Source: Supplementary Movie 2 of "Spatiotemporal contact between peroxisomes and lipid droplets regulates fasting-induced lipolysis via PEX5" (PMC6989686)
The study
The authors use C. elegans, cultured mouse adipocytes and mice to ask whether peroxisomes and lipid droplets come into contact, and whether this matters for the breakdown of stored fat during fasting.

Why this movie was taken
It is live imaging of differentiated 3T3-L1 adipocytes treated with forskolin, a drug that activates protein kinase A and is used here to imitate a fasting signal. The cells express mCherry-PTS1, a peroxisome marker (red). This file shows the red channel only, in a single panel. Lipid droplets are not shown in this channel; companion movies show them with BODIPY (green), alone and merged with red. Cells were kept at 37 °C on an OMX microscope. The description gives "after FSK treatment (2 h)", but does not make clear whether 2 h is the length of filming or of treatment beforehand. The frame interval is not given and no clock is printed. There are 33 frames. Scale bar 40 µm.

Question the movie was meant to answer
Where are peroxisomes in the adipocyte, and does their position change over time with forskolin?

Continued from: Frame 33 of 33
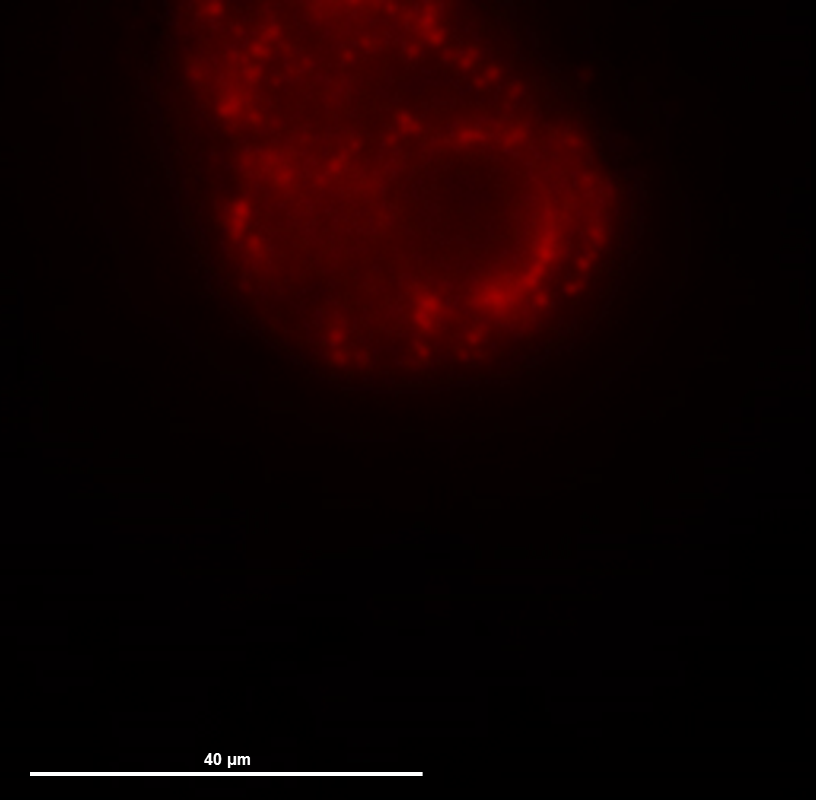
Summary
An adipocyte's stored fat confines peroxisomes to narrow cytoplasm around its droplets. Forskolin raises cAMP, and PKA is known to activate lipolysis at droplet surfaces. mCherry-PTS1 reports peroxisomes that have imported the marker, but not their fatty-acid oxidation. No frame interval is given, so times are frame numbers.

In frame 1 peroxisomes already line the cell edge, the wedges and the borders of three large territories, which the companion BODIPY movie shows to be droplets of about 13, 18 and 15 µm; a fourth, unstained area is probably the nucleus. The two lower droplets draw together, their gap falling from about 6.4 µm (frame 1) to 4.0 (frame 11) and 1.8 (frame 16), reopening to 2.8 (frame 20), then closing to about 1 as they come to lie at different heights (frames 25–33). Peroxisomes pack between them by frame 11 and have largely left by frame 16. They form a band on the right-hand droplet's outer rim by frame 16 and nearly surround it by frame 20, but the ring opens by frame 24. The outer line loosens into puncta by frame 28, and a lower arc forms by frame 31 and reopens by frame 33.

Peroxisomes therefore seem confined but exchangeable, and moving droplets account for some of the exchange. Jostling, microtubule transport and brief tethering are all possible, while drift and focus changes limit tracking. The right-hand droplet's diameter falls only about 5%, much of it as the droplet tilts; BODIPY dims by about half, which bleaching and focus can explain, so lipolysis is not shown.

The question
The movie answers this partly. Peroxisomes sit around the droplets, in the wedges between them and along the cell edge (frames 1, 11, 16, 28 and 33). Their local positions change: the patch between the lower droplets in frame 11 has gone by frame 16, and the outer-rim band of frame 16 becomes scattered clusters by frame 28, then a lower arc by frame 33. The share of puncta within 2 µm of the right-hand droplet averages about 16% in frames 1–11, 23% in frames 16–24 and 19% in frames 25–33. Relative to the area available, that is about 1.5 to 1.8 times the expected density, with no steady trend. Its rim does become brighter relative to nearby cytoplasm, from about 1.3 to 1.6 times, but the droplet's edge also sharpens, so focus could explain this. No clear sustained movement toward the droplets appears.

An effect of forskolin cannot be judged. There is no untreated cell or certain baseline, the interval is unknown, and focus changes could mimic recruitment. BODIPY places peroxisomes beside droplets, but this resolution cannot show contact.

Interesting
1. In frame 33 peroxisomes form an inner band beside the right-hand droplet and a beaded row about 4 µm outside it, with no droplet resolved between. These could be droplet-associated and peripheral pools. The arrangement is fairly clear, its meaning uncertain. Three-dimensional imaging with BODIPY, plasma-membrane and microtubule labels would test this.

2. Peroxisomes enter the gap between the lower droplets as it narrows to 4 µm, leave as it closes to 1.8 µm and return in part as it reopens (frames 7–20). Droplet crowding may sort peroxisomes by available space; confidence is moderate because the left droplet leaves focus. Volume imaging with microtubules intact or depolymerised would separate squeezing from transport.

3. Clusters become lines and lines become puncta (frames 11–12, 24–28 and 31–33). Packing and loosening of neighbours is likelier than elongation and fission, with moderate confidence. Fast super-resolution imaging with a peroxisomal membrane marker, photoactivated single peroxisomes and DRP1 inhibition could separate these.

4. A smooth, faint line borders parts of the droplets (frames 1, 11 and 12). It may be unimported marker in a thin cytosolic film, or blurred or elongated peroxisomes; my confidence is low. PEX14 or PMP70 co-labelling, plus mCherry without PTS1, would distinguish them.

